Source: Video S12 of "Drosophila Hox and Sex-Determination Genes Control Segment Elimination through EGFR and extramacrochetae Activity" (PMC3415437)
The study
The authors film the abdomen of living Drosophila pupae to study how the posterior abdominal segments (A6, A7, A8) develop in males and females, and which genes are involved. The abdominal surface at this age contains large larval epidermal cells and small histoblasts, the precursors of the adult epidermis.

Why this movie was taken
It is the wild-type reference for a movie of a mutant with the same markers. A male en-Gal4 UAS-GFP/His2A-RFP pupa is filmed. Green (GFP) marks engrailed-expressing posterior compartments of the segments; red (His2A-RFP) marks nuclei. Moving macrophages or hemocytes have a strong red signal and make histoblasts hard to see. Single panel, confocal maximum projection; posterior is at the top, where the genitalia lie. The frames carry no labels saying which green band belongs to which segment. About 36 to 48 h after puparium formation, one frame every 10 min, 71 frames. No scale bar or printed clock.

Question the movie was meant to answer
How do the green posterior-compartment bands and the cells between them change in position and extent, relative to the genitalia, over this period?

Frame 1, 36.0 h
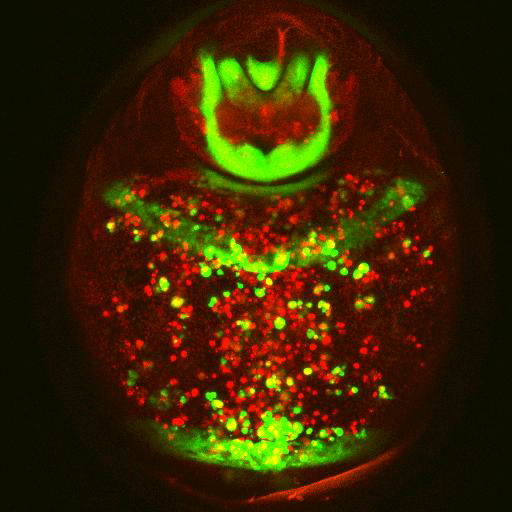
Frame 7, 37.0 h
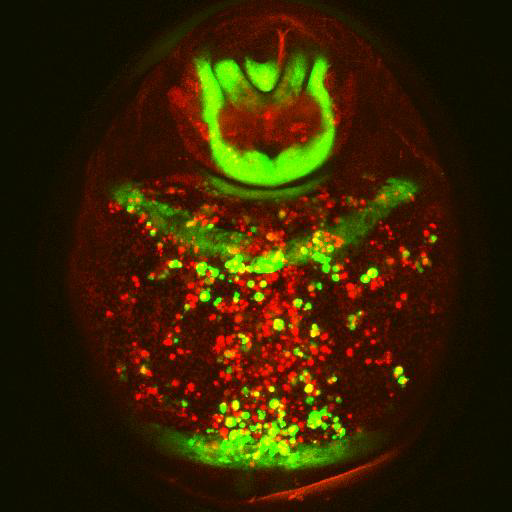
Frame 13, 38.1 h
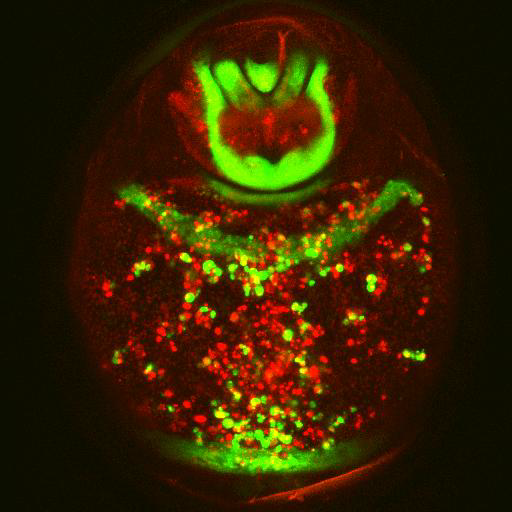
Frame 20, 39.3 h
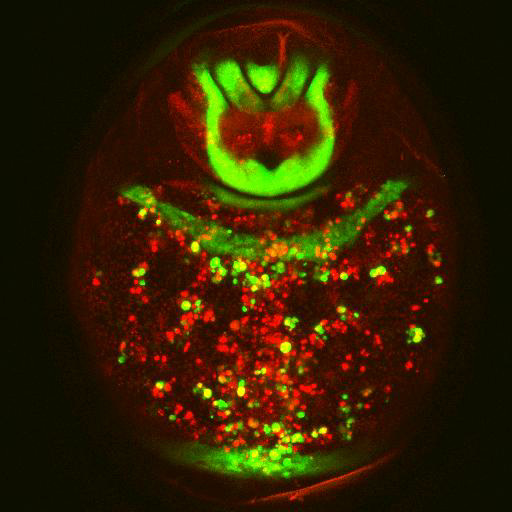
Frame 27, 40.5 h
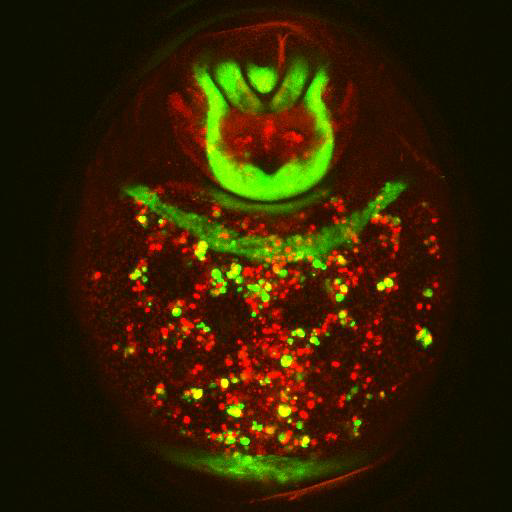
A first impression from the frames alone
The posterior A6 band halves its width and brightens while its lateral span is nearly kept. Seen: the arms slim to about half while the tips stay almost in place, and the GFP in the band becomes brighter, sharper-edged and more streaky along its length between about 39 h and 45 h. Losing width by cell loss alone would not brighten the rest. Inference: the same cells may be packing into less surface by apical constriction, rearrangement along the left-right axis, or folding of the band into an intersegmental crease, while the gap to the genitalia closes. The notes record the slimming, but not the accompanying brightening, which favours compaction. Rising GFP expression or better focus could also contribute.

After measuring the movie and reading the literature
Last male abdominal stripe thins, only partly brightens
In two of two normal male fly pupae measured, the green rear stripe of the sixth abdominal segment became about half as wide or less while the segment behind it disappeared, and it brightened in most but not all places; why it thins is not settled.

No test here can decide the mechanism: these are maximum projections without z-sections or cell outlines in the stripe, and the one available test, conservation of signal, mostly went against pure packing.

The green stripe nearest the genitalia is the posterior compartment of A6, as Figure 4I marks it. In Video S12 it narrows in 5 of 5 measured regions by 35-50%. Its lateral span is kept from frame 20 to 60; earlier it loses roughly 9% by eye. Brightening occurs in 4 of 5 regions; the left inner arm dims by 22%. Arms brighten mostly before about 42 h; only the midline follows the stated timing. A nearby unsaturated green arc shows no trend in peak, so overall gain or bleaching is not the cause.

The first reader proposed that conserved signal would favour packing and a proportional fall would favour loss. The midline keeps its signal while losing a third of its width. The other four regions lose 18-53%. For the whole band, area falls 29% and signal 24% between frames 15 and 60. The refutation is therefore largely met in the arms and not at the midline.

Narrowing repeats in the other wild-type movie, S3, so 2 of 2. Three of three usable regions there narrow and brighten, but signal falls 23-44%. In that one animal A5p does not halve; its five blocks change by about -11% to +13%.

The emc mutant (one movie) weakens any causal link with A7 loss. The paper reports that A7 extrusion is largely prevented, yet the midline halves and the arms narrow by about a third before re-widening, without brightening. A5p thins there too, perhaps by tilt. In one Fab-7 movie the A5p band facing the vanishing segments does not narrow.

In both outer arms of S12 the anterior edge moves backwards while the posterior edge changes little; the genitalia advance about 33-35 px after drift. In S5, rim cells look smaller at the end, but the size gradient is uneven and compartments are unmarked.

Seen: regional narrowing and brightening. Untested: cause. Foreshortening (about 35%) and crowding (about 30%) are about equally likely as main component, with loss of labelled tissue about 20%.

The source figures showing these movies (2B, 4I, 4J) display the thinner band; the passages read do not describe or plot it. Supplementary TIFFs were not opened. Searches found no report of it, and the nearest opened papers treat boundary mechanics. What is new is a measurement, not a mechanism.

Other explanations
1. Foreshortening or infolding of the rim, main component, about 35%. For: S5 rim recedes from about y 160 to 280 (by eye); A5p thins as it turns out of view in S12 and S13. Against: that A5p mostly dims, A6p mostly brightens. Untested: no z-stack.
2. Loss of cells or of en>GFP, main component, about 20%. For: integral falls in 4 of 5 regions; left inner arm loses 53% and dims. Against: peak rises in 4 of 5. Untested: no cell counts.
3. Rising GFP expression, or focus or gain, about 8% together. Cannot by itself explain narrowing; reference arc peak shows no trend. Expression in A6p itself untested.
4. Left-right convergent extension, about 7%. Arc length between fixed columns falls 324 to 313 px and the tips do not move apart; material sliding ventrally out of view is untested.
5. Link to A7 removal: temporal only. In emc mutant S13, where the paper says A7 extrusion is largely prevented, arms still narrow from f2 to f22 (left 20.0 to 14.0, right 19.5 to 12.5) before re-widening to 25.0 and 16.5, and the midline narrows 21 to 11 px. This speaks against A7 loss as the sole cause.

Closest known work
Nearest: PMC3415437 (source, opened, passages and Figures 2 and 4). Same movies; A7 extrusion and A6p contact with the genitalia; thinning visible in figures. What is left as new is only the measurement of A6p width and signal by region.
PMC10022687 (opened, passages): Myosin II at the forming A/P boundary of pupal abdomen; same tissue, earlier, not A6p thinning.
PMC7729853 (opened, passages): Toll-1 straightens the abdominal A/P boundary; boundary shape, not compartment width.
PMC4207640 (queried in full text, no match for my words).
PMC4682055 (abstract opening only): cell intercalation in male genitalia rotation.
Source reference 15 (de novo en) not found or read.

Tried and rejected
Cell counting across A6p in S12: macrophage nuclei dominate red.
S6 nuclear spacing: A5p nearest-neighbour distance mostly 6.3-8 px while the band widened at both sides (left 30.9 to 42.2, right 34.6 to 39.9 px, f24-f75; midline 48.2 to 49.2 px with scatter 32-49). Against facing vanishing segments being enough; but a mutant, another segment, not yet in contact.
S12 A5p: leaves view. S13 A5p: narrows before and while dimming, cannot separate tilt.
S13 genital position hit its window limit; its landmark fit failed at one frame; unused.
S3 midline merges with the adjacent arc (FWHM jump at f46) and S3 right inner arm is saturated by larval cells: unused.
S12 reference arc at f70 merges with the band: unused.
S5 watershed uncorrected, not compartment-marked: weak.

